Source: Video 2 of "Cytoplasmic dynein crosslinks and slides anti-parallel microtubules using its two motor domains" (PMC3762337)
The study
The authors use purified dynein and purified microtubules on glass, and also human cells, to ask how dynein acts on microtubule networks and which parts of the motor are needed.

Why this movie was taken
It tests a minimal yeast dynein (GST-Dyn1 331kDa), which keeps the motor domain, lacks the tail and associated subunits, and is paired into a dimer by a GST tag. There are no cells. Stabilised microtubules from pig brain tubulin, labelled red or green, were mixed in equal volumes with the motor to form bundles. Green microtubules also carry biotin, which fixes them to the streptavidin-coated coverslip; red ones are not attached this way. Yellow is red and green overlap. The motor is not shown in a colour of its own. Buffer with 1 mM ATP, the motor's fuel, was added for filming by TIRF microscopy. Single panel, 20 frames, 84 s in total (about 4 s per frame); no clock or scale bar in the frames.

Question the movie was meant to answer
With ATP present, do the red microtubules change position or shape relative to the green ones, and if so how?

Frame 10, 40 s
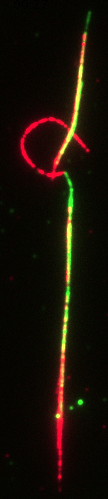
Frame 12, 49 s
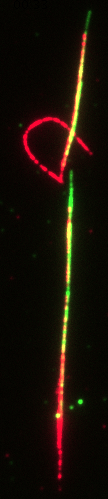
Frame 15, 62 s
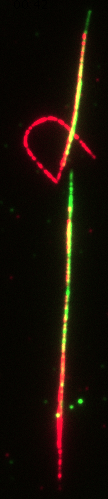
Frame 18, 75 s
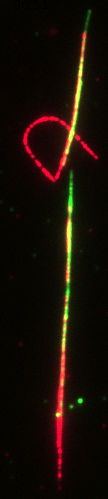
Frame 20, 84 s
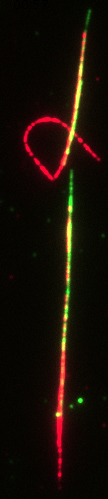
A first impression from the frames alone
A filament end slides up to a crosslink and is kept there instead of sliding off. Frames: at 40-44 s the trailing end still overhangs the contact. By 49 s the overhang is gone, yet the two ends stay joined to 84 s while the loop microtubule keeps sliding and drags the other tip past the bundle axis. Established: dynein steps toward minus ends, and a crosslinking motor moves each filament plus end leading, so if dynein drives this sliding the trailing end should be a minus end. Inference: dyneins may reach this end and stay bound instead of stepping off, giving a load-bearing end joint with no tail, dynactin or NuMA-like partner. The notes report the joint, but not that it forms when the filament end arrives. A persistent minus-end joint would be a minimal version of pole focusing.

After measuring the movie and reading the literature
Sliding microtubule ends stay joined tip to tip
In one movie, a microtubule driven by a stripped-down dynein slid until its rear end met another microtubule's tip and stayed joined for the remaining 35 seconds, but the same rear end had just broken away from a different tip.

What cannot be tested comes first: the motor is invisible, microtubule polarity is unmarked, no force was measured, and no movie without motor or ATP exists. The cause of the joint is therefore inferred.

What is seen. As the red loop is driven out of the bundle, its leading end pushes across the upper bundle and its rear end is drawn off the lower one. At 35-44 s the rear end overhangs the tip of a second red filament; the overhang falls from 15 to 0 px by 49 s. In 9 of 9 frames from 49 to 84 s the tips form a V without a gap. The loop still slides: its leading end lengthens by about 10 px, its arc shortens by about 8 px and total length stays within 2%. The joint moves about 9 px sideways, away from the lower bundle axis, not past it as first described.

What speaks against a rule. This movie shows two tip-to-tip joints, and one broke. At 35-40 s the same rear end held and bent the green tip of the lower bundle; by 44 s it had let go. Sliding slows after the second joint forms, but to about the paper's usual speed, so slowing is not evidence of load.

Other movies. In Video 4, same motor, the rear end stops about 4 px inside the track end and stays about 30 s, although another microtubule crosses beside it. Video 5 looks similar by eye. Video 6 stops as the end arrives; brain dynein in Video 3 stalls earlier; Video 1 cannot be scored.

Meaning. A few dyneins bridging a last short overlap is the likeliest cause. The paper's antiparallel events (18/21 and 21/22) make the loop's rear end probably minus. The second tip may be plus, because its filament seems to emerge tip-first. Sticky ends remain possible.

Prior report. The authors state that filaments moved by this motor frequently reached the track end and swivelled there, and mark it in Fig. 2A. Fig. 1F stops at 39 s, before the lasting joint. Pole focusing by a minimal dynein meets their own negative test in cells. Later papers link minus-end clustering to dynein pile-up and NuMA.

Verdict. The joint is real, but end retention by this motor is already reported. What remains is one further example between ends not fixed to glass, and one that broke.

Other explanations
A. Non-motor sticky ends, protein aggregate, or an inactive (rigor) dynein bridge: about 25%. For: no motor image, no ATP-free or motor-free control movie, and both joints used the same trailing end, which could be a sticky end. Against: motor was gel-filtered; the related Dyn1-387 looked unaggregated, which is a different construct.
B. Ordinary residual overlap below optical resolution that would separate later: this is the mundane form of the best explanation and is included in it. For: the first joint separated; in Video 6 the trailing end slows from about 4 to 2 rows/frame as it reaches the track end, but the movie then stops.
C. Joint stuck to the glass: about 5%. Against: it moves about 9 px sideways.
D. Chance overlap in projection: about 5%. Against: both tips move together in 9 of 9 frames.
E. One kinked filament rather than two: about 5%. Against: X crossing with two free overhangs at frames 9-10.
F. Minus-end-selective, minimal pole focusing: a stronger claim inside the best explanation, not supported here; the paper found that GST-hDyn does not rescue unfocused poles in cells.

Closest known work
Nearest: PMC3762337 (source, opened). Same: this motor, filament end retained and pivoting at another filament's end. Left as new: one example with two ends not themselves fixed to glass, the loop still sliding elsewhere, plus one joint that broke. No new principle.
PMC5706958 (opened at passages): says dynein pile-up at minus ends was seen in vitro (McKenney 2014; Soundararajan & Bullock 2014) and can drive minus-end clustering (Tan et al. 2017). Differs: the title names dynein-dynactin. Tan et al. was not found by my search and is known here only through this citation.
PMC11812572 (opened at passages): dynein/dynactin/NuMA carries minus ends to other minus ends; uses partners absent here.
PMC6037785 (opened at passages): kinesin-14 HSET on stabilised microtubules bundles and slides but makes no asters unless clustered; different motor.
PMC3985186 (not opened, abstract opening only): native dynein-dynactin mRNA complexes and microtubule ends.

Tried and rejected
A minimal-path trace without waypoints took a short cut and was replaced. In a check the drift correction of the crossing had the wrong sign; the effect (1-2 px on protrusion) was corrected by hand and does not change the joint or the constant contour to within a few px. Slowing after the joint forms was considered as evidence of load and dropped: the later rate equals the paper's normal rate. Tail tracking in Video 4 had a false start (frame 30) and is unreliable at frames 42-46; only frames 55-62 are used. Video 5 end attachment was judged by eye only, and a short overlap inside the bundle cannot be excluded. Motor build-up, polarity and end-specific lifetimes could not be tested.

